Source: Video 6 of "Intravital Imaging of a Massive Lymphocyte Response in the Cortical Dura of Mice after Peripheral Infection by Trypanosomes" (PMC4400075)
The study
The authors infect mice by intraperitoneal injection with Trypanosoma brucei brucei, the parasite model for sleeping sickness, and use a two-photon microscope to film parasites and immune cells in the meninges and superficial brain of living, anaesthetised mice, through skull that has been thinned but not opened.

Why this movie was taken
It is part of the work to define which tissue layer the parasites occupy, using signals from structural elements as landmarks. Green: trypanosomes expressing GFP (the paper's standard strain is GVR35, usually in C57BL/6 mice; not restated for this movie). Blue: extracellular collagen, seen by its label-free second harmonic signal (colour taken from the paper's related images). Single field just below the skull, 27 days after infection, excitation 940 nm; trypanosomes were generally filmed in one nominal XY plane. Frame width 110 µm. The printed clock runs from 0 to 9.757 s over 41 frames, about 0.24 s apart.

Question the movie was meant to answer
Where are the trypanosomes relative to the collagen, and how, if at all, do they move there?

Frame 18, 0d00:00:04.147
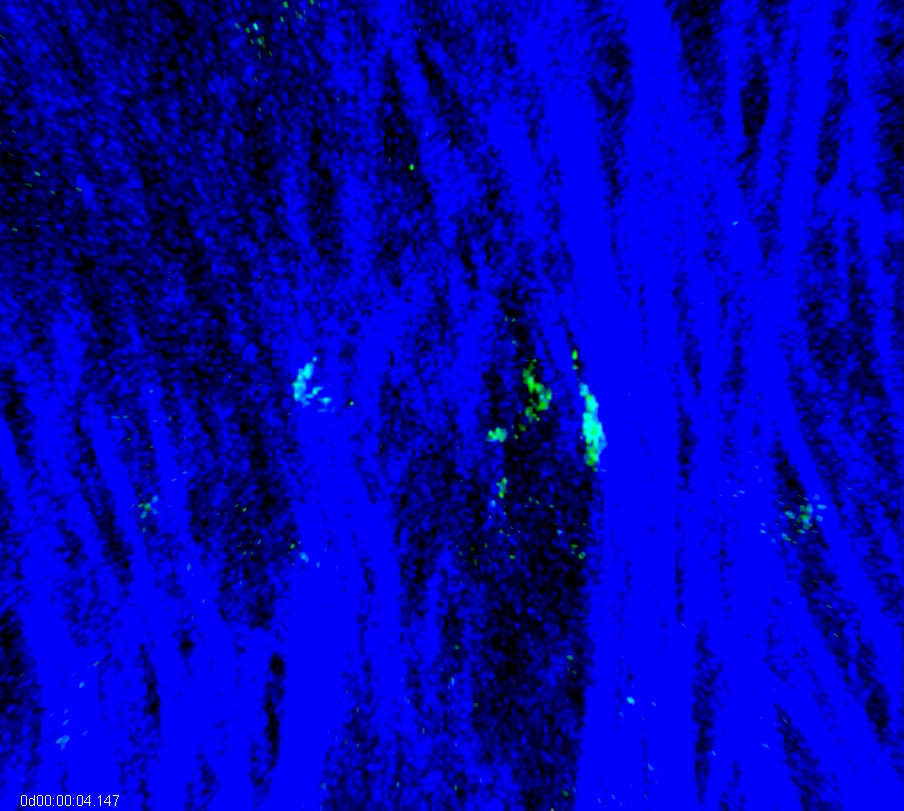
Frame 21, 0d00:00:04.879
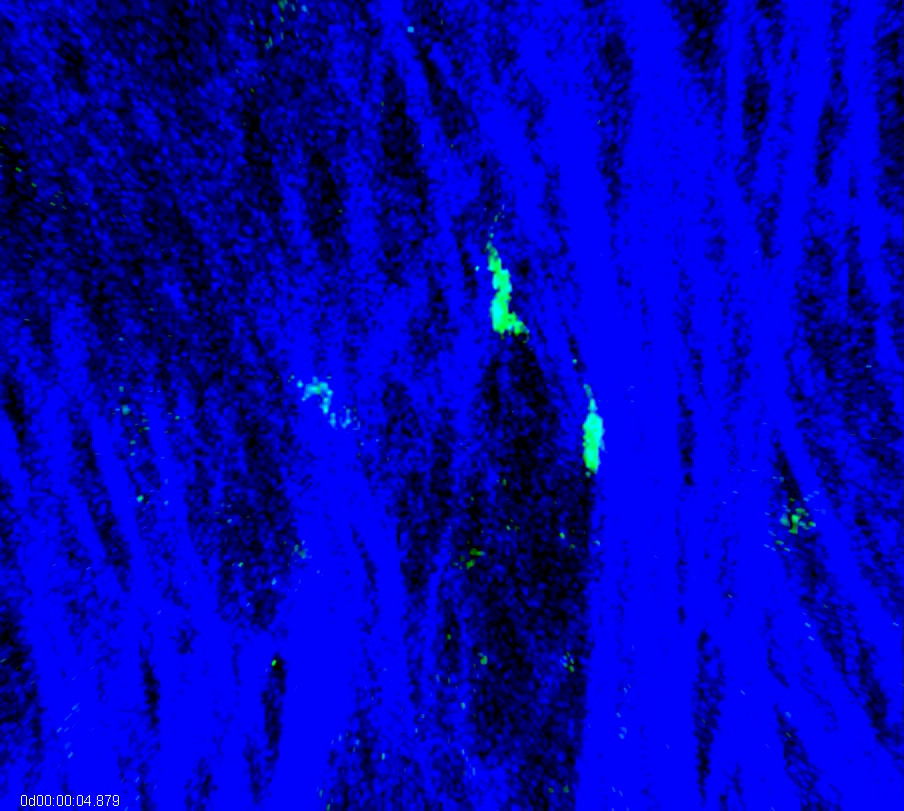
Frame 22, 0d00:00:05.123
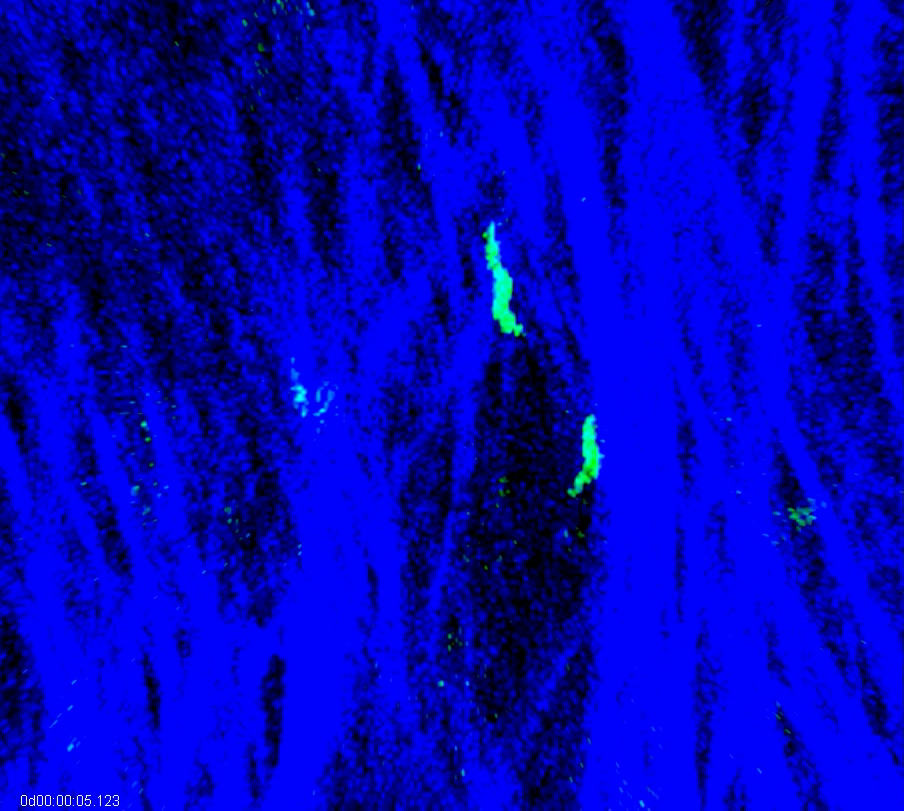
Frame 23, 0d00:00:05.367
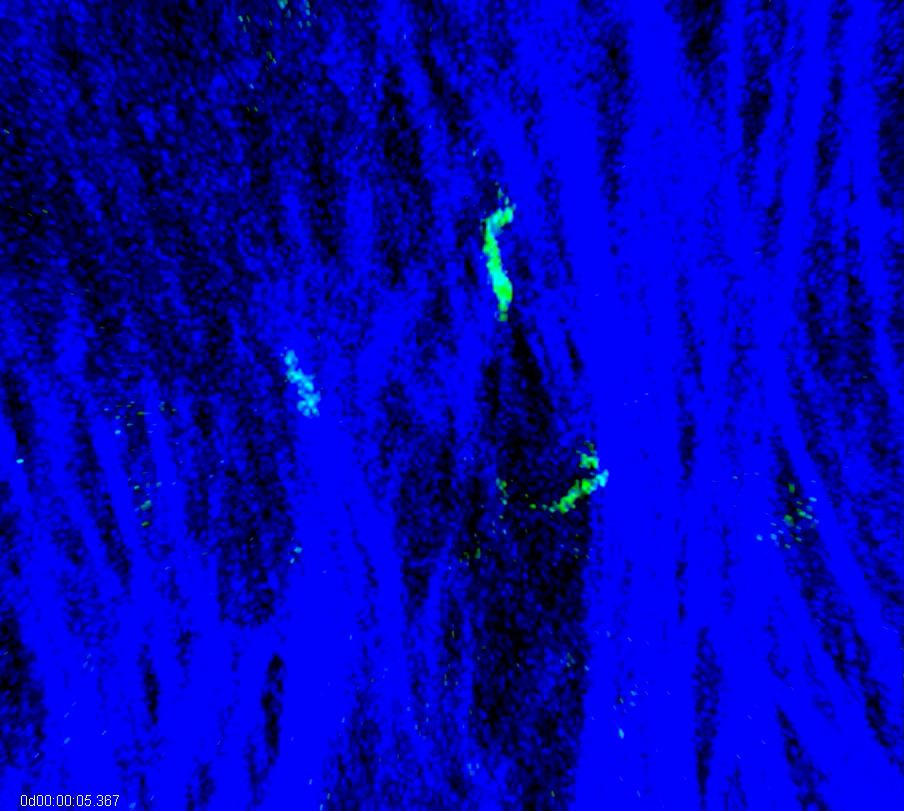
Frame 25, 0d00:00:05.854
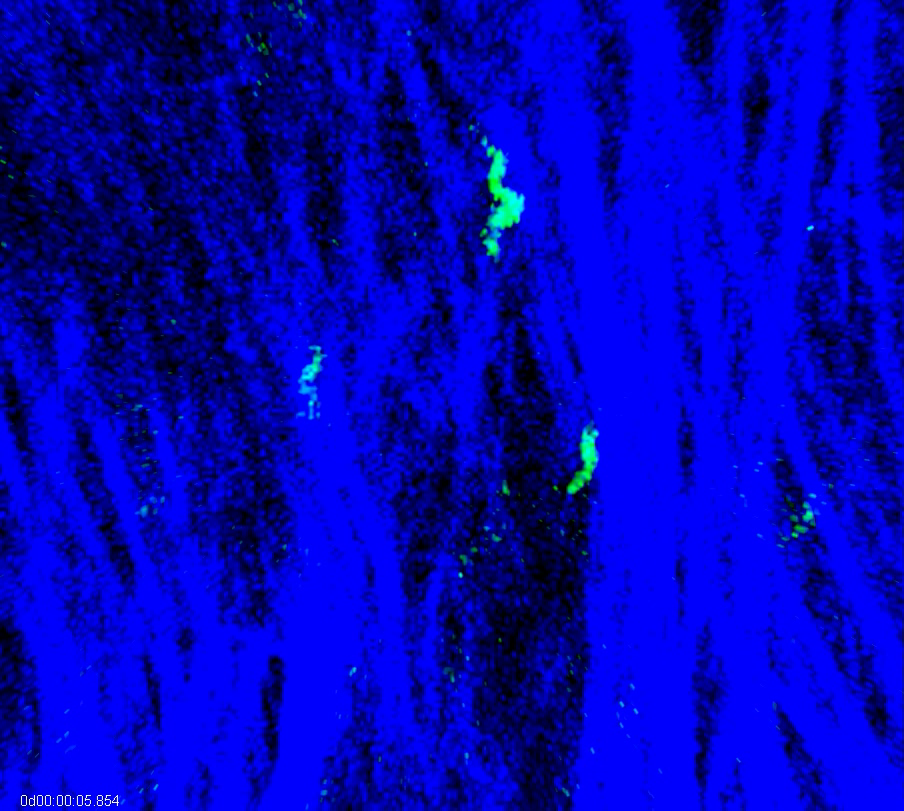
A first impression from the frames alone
One trypanosome runs, stalls, sweeps its tip, backs out and folds toward the gap at a collagen constriction. The frames show a forward run of both ends over 4.15-5.85 s. There follows about 2 s of beating without gain, with the leading tip bending first to one side and then the other. The whole body then moves rearward about 5-6 µm with its wavy shape kept, mostly within 0.5 s, and finally the front folds back toward the open gap. The fastest rearward step at the rear end (about 4 µm in one frame interval) is of the same order as the forward run, which fits active propulsion better than slow recoil. Backward swimming in collagen and pillar arrays is known from culture work (PMC3499580). Seeing the whole sequence in a living host would be a candidate trap-escape or path-searching programme. Wave reversal itself is inference, because 0.24 s frames cannot show wave direction.

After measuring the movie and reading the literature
Trypanosome backs off and folds within collagen
In the outer brain covering of a living mouse, one trypanosome swims about 25 µm up a narrowing between collagen bundles, beats without progress, slips back about 5 µm and folds its leading end toward where it came from; this kind of to-and-fro movement is already known for trypanosomes in confined spaces.

Wave direction, depth and the anterior end cannot be read in this movie, so the mechanism is untested. What is seen is one event in one of three parasites.

In frames 18-25 the parasite moves from the dark gap up between converging collagen bundles, 24.8 µm in 1.7 s, both ends advancing. For about 2 s it beats in place, its leading tip pointing left, right and left. In frames 33-35 it moves back: centroid 5.3 µm, front 5.5 and rear 6.0 µm, the largest two-frame back-step of both ends in the movie. Then the front folds round to face the gap; the folded limb grows from 15% to 43% of the signal. Local collagen moves by at most 0.07 µm, and the same test finds an imposed shift, so this is not tissue motion.

Several measurements soften the account. Part of the rear's step is recovery from a curl in frame 32. The faint front tip hardly moves from frame 33 to 34, and the shape is not strictly kept to frame 35. Single-frame back-steps of 3 µm or more also occur in the open gap. During the fold the rear regains 6.6 µm, so the cell has not left the lane when the movie ends; it looks like a short back-step and an unfinished U-turn. That reading is inference.

A special response to a constriction is not supported. The edge parasite in the same movie goes up and returns about 10 µm. In S7 one parasite runs about 37 µm, dwells at a vessel stump, folds into a U and returns. S4 gave turns in 10 of 31 tracks, but viewing them showed merged cells in several, so I do not lean on it. A dark lane continues past the stall point, so the barrier is assumed.

The source paper calls the movie a trypanosome 'struggling through collagen' and reports that dural trypanosomes stay in localities under 30 µm with occasional abrupt displacements, plotted in Fig 10B and C and Fig 11. It does not, in the passages found, describe this sequence. Backing out of traps by beat reversal is described for T. brucei in collagen and pillars and in tsetse tissue, with sharp U-turns, and backward swimming for another trypanosome in living zebrafish. Back-and-forth swimming of T. b. brucei in a mouse brain capillary was filmed in 2012. This is a new setting for known behaviour.

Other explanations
1. Elastic recoil or passive release after pushing into fibres (about 15%). For: the rear uncurls just before (frames 32-33). Against: it comes about 2 s after forward gain stops, lasts two frames and is followed by an active fold. Not excluded.
2. Turning or rolling out of plane that looks like translation (about 15%, may add to any other). For: single plane with poor depth resolution, frame 32 loses about a third of its signal, the shape changes in frames 34-35. Against: brightness and area steady over frames 33-35.
3. Tissue or breathing motion (<1%): local collagen still, with a working positive control.
4. A constriction-triggered trap-escape programme (about 15%). Fits the order of events in 1 cell; reversals also occur away from this throat in the same movie.
5. The initial run is itself backward (about 10%). A thin faint upper tip in frames 26-34 suggests a flagellar end, but both ends taper.

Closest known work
PMC5570225 (opened at passages), the nearest: T. brucei insect stages in tsetse tissue, stuck in narrow folds, 'reversed waves and backed out of their trap'; sharp U-turns in limited space. Same elements; differs in host, stage and resolved waves.
PMC3499580 (opened): T. brucei in collagen networks and narrow pillars; about half of persistent swimmers go backward by beat reversal; trap escape proposed. Same behaviour and idea; in vitro.
PMC6759355 (opened): T. carassii in living zebrafish; backward swimming in fin tissue, direction change after obstacles, 'whip-like' reversal. Living vertebrate; different species.
PMC4752354 (opened): T. brucei beat reversal and backward swimming in wet blood films, without a need for obstacles in related species.
PMC3432051 (opened): T. b. brucei swims 'back and forth' in a mouse brain capillary, flagellar tip leading. 
PMC10667367 (opened): T. brucei entangled with collagen in a skin equivalent; no backward motion in the passages found.
Left as new: only that the sequence is seen for one parasite in mouse dura.

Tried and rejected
Tissue drift: rejected, with a positive control. Focus change as the main cause: not favoured. Finding the anterior end by width: inconclusive. First turn counter returned zero though traces clearly reversed; faulty, replaced by one that recovers known turns. S4 as support: dropped after viewing the events, since several tracks merge touching cells. Clustering of turns on collagen: none seen, weak test. Wave direction and depth cannot be measured here.

